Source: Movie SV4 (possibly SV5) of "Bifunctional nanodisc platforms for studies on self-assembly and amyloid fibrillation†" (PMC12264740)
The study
The authors mix human amylin (hIAPP), a peptide that can form amyloid fibrils, with lipid nanodiscs of about 10 nm. The discs contain DMPC:DMPG (4:1) held by a belt of either a polymer (PMA) or a peptide (4F). They compare how the two kinds affect amylin assembly.

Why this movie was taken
By file order it belongs to the set (SV3 to SV8) in which nanodiscs lying on mica are imaged with freshly prepared hIAPP monomer. The text cites this set for PMA-nanodiscs, but the belt type, the peptide concentration (200 nM to 5 µM were tested) and the time since peptide addition are not certain for this file. It is a cell-free, single-panel, high-speed atomic force microscopy recording. There is no fluorescent marker; the dark-to-bright orange scale is taken to show surface height, brighter being higher. The printed clock runs from 0.0 to 29.6 s over 33 frames, about 0.9 s apart. Scale bar 50 nm.

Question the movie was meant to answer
What do the nanodiscs and the surface between them look like over time when hIAPP is present?

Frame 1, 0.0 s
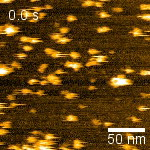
Human amylin, a 37-residue hormone that pancreatic β-cells co-secrete with insulin, is being offered small patches of membrane on mica. Each nanodisc is a DMPC:DMPG bilayer about 10 nm wide, its edge sealed by a belt (PMA or 4F; which one is uncertain here). From other work, the cationic peptide is drawn to anionic lipids such as DMPG, often binds first as a partly helical form, and can then convert to β-sheet oligomers and fibrils. Depending on lipid, belt and peptide ratio, a membrane can speed that conversion or hold the peptide back. The experiment asks whether assemblies appear on the discs or between them.

At the start, the discs are already adsorbed and mostly dispersed. Many compact particles measure roughly 10–15 nm across, as expected for single discs broadened by the tip. Others touch in pairs or clumps, and a few taller bodies, one about 30 nm wide, are probably clustered or stacked discs or discs carrying peptide; height alone cannot separate these. Streaked edges along the scan lines suggest some particles are loosely held and shift during imaging. No elongated fibril is evident, and amylin monomers would be too small or mobile to identify, so bare-looking mica does not exclude them.

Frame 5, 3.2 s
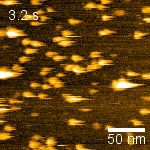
The discs are behaving as an anchored population: over 3.2 s they neither scatter, fuse nor grow into fibrils. Nearly every disc and clump keeps the same neighbours, while the whole pattern shifts together by about 5 nm, which is stage drift rather than disc migration. A free 10 nm disc would diffuse far out of view between frames, so these are held to the mica, probably by charge and ion bridging, possibly helped by cationic amylin.

The tapered tails now point the same way on most particles, so they reflect the tip failing to follow the downhill side; this weakens my earlier reading of streaks as loosely held discs. The same lag probably explains why two neighbouring clumps near the centre now seem bridged. One elongated body resolves into two lobes, consistent with two touching discs. A low, curved strand about 15 nm long extends from one low disc at lower left from 0.8 s on; it could be a small peptide assembly, loosened belt or lipid, or low adjoining particles. The tallest clusters persist without spreading, although their tops exceed the display scale and would hide a gain in height. So short a window cannot exclude amylin binding or slow nucleation.

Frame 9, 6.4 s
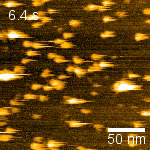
The discs remain pinned as separate units, and no amylin fibril forms in these further 3 s. Disc neighbours are preserved while the whole pattern drifts about 3 nm. Many discs lengthen along the scan direction around 5.6 s, then regain compact outlines by 6.4 s. A fibril would persist and extend from its end, so this brief, shared stretching is better explained by poorer tip tracking. The two central clumps are again separated by a gap, supporting my earlier view that their bridge was not a peptide link.

A small cluster below centre looks rounder than its earlier two-lobed form. Its discs may have shifted against each other, but its outline varied between scans, so fusion or peptide binding cannot be inferred. The tallest bodies also show no sustained growth. In other studies, amylin nucleation at micromolar concentrations commonly takes minutes to hours, so this quiet interval fits a lag phase as well as peptide restrained by discs.

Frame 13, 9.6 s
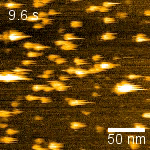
The discs stay anchored, and the visible change is limited to small variations in how touching neighbours are resolved; no amylin fibril appears. The disc pattern keeps its arrangement while drifting about 3 nm. The cluster below centre that looked rounder at 6.4 s again shows separate lobes by 8.8 s, so its rounding was not lasting fusion; it is better read as discs in contact that were poorly resolved, or that jostle slightly against each other.

Two side-by-side discs lower in the field, apart at 6.4 s, look joined from 8.0 s on, and the central clumps seem linked again at 9.6 s. The central link has already come and gone, and both lie largely along the scan direction, where tip lag can fill a gap. Weak, reversible disc contact remains possible, as does peptide between discs, but a growing fibril would lengthen progressively, which neither link does. The tallest bodies do not grow steadily, so they show no sign of acting as amyloid seeds yet.

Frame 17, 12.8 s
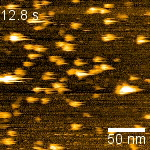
The discs remain anchored and separate, and amylin still builds no growing structure on or between them. Their arrangement is kept while the pattern drifts about 3 nm. The side-by-side pair lower in the field, joined at 9.6 s, has a clear gap again by 12.8 s, so that link was reversible contact or tip lag, not fusion or a stable peptide bridge. The central clumps also separate around 11–12 s, and only a thin tail nearly closes their gap at 12.8 s. The faint curved strand at lower left is still present at its earlier length of about 15 nm, so it is a lasting feature that is not extending.

Left of centre, one disc seems to send a thin extension toward its neighbour at 12.0 s, yet it is compact again one scan later. An amyloid fibril would not normally withdraw that fast, so tip lag is likelier. The disc beside the tall body at the left edge changes from streaked to rounded over the last scans; it may have settled more firmly, or simply be better tracked. If amylin is binding, it probably does so as monomers or small oligomers below what these height images can distinguish.

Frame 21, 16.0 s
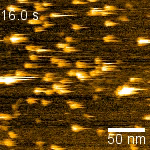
The discs hold their places on the mica, and amylin still produces no growing fibril. Disc neighbours are preserved while the pattern drifts about 2 nm. Around 14.4 s a row of discs below centre seems to join into a chain, and the central clumps link again. By 16.0 s the row's lobes are distinct and the clumps have a narrow gap, so neither was lasting fusion or fibril extension. Sharp single-line streaks strike different discs in successive scans, which fits poorer tip tracking, though brief disc wobble or loosely held peptide could add to it.

The faint curved strand beside the low disc at lower left stands out especially clearly at 16.0 s, but it is the same feature seen since the first second and is still about 15 nm long. Its outline varies between scans with image quality, not in a steady direction. A fibril recruiting amylin would be expected to lengthen; this strand does not, so it is either a stalled peptide assembly or something else, such as loosened belt or lipid or low adjoining particles.

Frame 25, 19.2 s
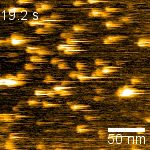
One disc now breaks the fully pinned picture. The isolated disc low in the field steps sideways by roughly 6 nm relative to its neighbours between 16.8 and 17.6 s, then keeps its new place through 19.2 s, while the rest of the pattern drifts only about 3 nm. My earlier account of discs holding fixed places was therefore slightly too strong: most are held, but at least one can slip about half its width and re-anchor. It moves along the scan lines, the way the tip-lag tails point, and bright streaks cross it just before the step, so the tip probably pushed it; a thermal hop between weak mica contacts is also possible.

A faint particle beside a trio of discs, about 8 nm wide since the start, looks broader at 18.4 s and reaches about 15 nm at 19.2 s. A disc or peptide assembly may have docked, but both scans are streaked and poor tracking could widen it. The curved strand at lower left is still dimly present at 19.2 s without lengthening, so it is not behaving as a growing amylin fibril. Touching pairs again separate and rejoin between scans.

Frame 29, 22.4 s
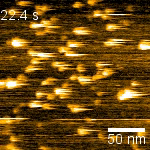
Most discs remain anchored, and amylin still builds no growing fibril, but one disc in a touching pair shifts against its partner. In the two-lobed body left of centre, the lower disc moves about 4 nm outward between 20.0 and 20.8 s and stays there through 22.4 s, leaving the pair longer and more open, while its partner and nearby discs keep their places. This displacement runs opposite to the tip-lag tails, so tails alone cannot explain it. The contact between two discs may have loosened or pivoted; tip disturbance is still a likely trigger, because one streaked scan crosses the pair as it shifts. Nothing here shows whether amylin sits at that contact.

The faint particle beside the trio of discs, broad at 19.2 s, is again about 6–8 nm at 20.0 s and stays faint apart from streaked scans. That is its size in most earlier scans, so the disc or patch there was not destroyed: something docked only briefly, or poor tracking widened it. The disc that slipped earlier now moves only with the roughly 3 nm pattern drift, supporting re-anchoring. The lower-left curved strand persists without lengthening, and the tallest bodies do not spread.

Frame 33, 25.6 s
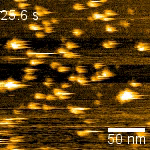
A second disc now slips along the mica, so the anchoring is weak enough to break for individual discs, while amylin still builds no growing fibril. The low disc that sat against the tall body at the left edge is still recognisable there at 24.0 s. At 24.8 s it is drawn into a bright streak that begins at the old place and runs past it, and at 25.6 s the site is empty. A similar disc now lies about 12 nm farther inward, next to its neighbour, and is probably the same one relocated. My earlier suggestion that it had settled more firmly now looks wrong. It moved the same way as the first disc that slipped, along the scan lines and toward the tip-lag tails, so a tip push is likeliest, although thermal hopping or detachment and recapture would look alike; the new site rests on one scan.

The lower disc of the two-lobed pair, displaced since 20.8 s, is back near its original place at 24.8–25.6 s, so that contact flexed reversibly and did not break. Most other discs keep their neighbours within about 2 nm of pattern drift. The faint particle beside the trio and the lower-left strand both persist without extension. Dark bands at 25.6 s are scan-line baseline shifts, not cleared mica.

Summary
Nanodiscs present amylin with small anionic membrane patches; their DMPG should attract the cationic peptide, though no binding can be seen directly. At 0.0 s the discs already lie on mica, singly, in touching groups and in a few taller clusters. Through 25.6 s, the last scan, nearly all keep their neighbours while the whole field drifts about 20 nm, so mica contacts hold most discs. Links between touching discs come and go, mostly as tip lag worsens and eases, so they are not fusion. Three discs move: one slips about 6 nm at 16.8–17.6 s and stays in its new place; the lower disc of a touching pair shifts about 4 nm by 20.8 s and is back by 24.8 s; another apparently relocates about 12 nm between 24.0 and 25.6 s. A small, faint particle looks broad at 18.4–19.2 s but is small before and after. A short, faint strand is present almost from the start and does not lengthen. No amylin fibril grows.

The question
The movie answers this partly. With hIAPP reportedly present, the discs remain mostly separate particles of about 10–15 nm with some clusters. The tall bodies do not spread, although their tops exceed the display scale, so a gain in height could be missed. The surface between discs carries no elongating fibril, only the short strand at lower left. Monomers or small oligomers could still be present unseen. The movie cannot show whether discs suppress fibrillation: about 26 s is too short. In other work, DMPC:DMPG discs with protein belts often delayed hIAPP fibrillation, less so as DMPG rose (PMC5706959). Wider-field recordings deposited with this paper, whose conditions are uncaptioned, resolve fibril-like rods that accumulate over minutes. There is no peptide-free or disc-free control for this field, and belt, concentration and peptide age are uncertain.

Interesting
1. Individual discs slip while their neighbours stay put. The two larger moves run along the scan lines toward the tip-lag tails, so a tip push is likely; the pair's shift first runs the other way and then reverses, so its contact may flex. I am confident of the first slip, moderately of the others. Varying tip force and scan direction, ionic strength and peptide dose, with disc-only controls, would separate these causes.

2. The faint particle beside a trio of discs broadens to about 15 nm at 19.2 s, then returns to 6–8 nm. A disc or peptide assembly may have docked briefly. Confidence is low because those scans are streaked. Faster, lower-force imaging with labelled peptide would show whether the visits are real and contain amylin.

3. A curved strand about 15 nm long beside a low disc persists throughout at the same length. It could be a stalled peptide assembly, loosened belt or lipid, or low adjoining particles. A real feature is very likely; its identity is unknown. Longer imaging, peptide-free discs and amyloid-specific labelling would test this.

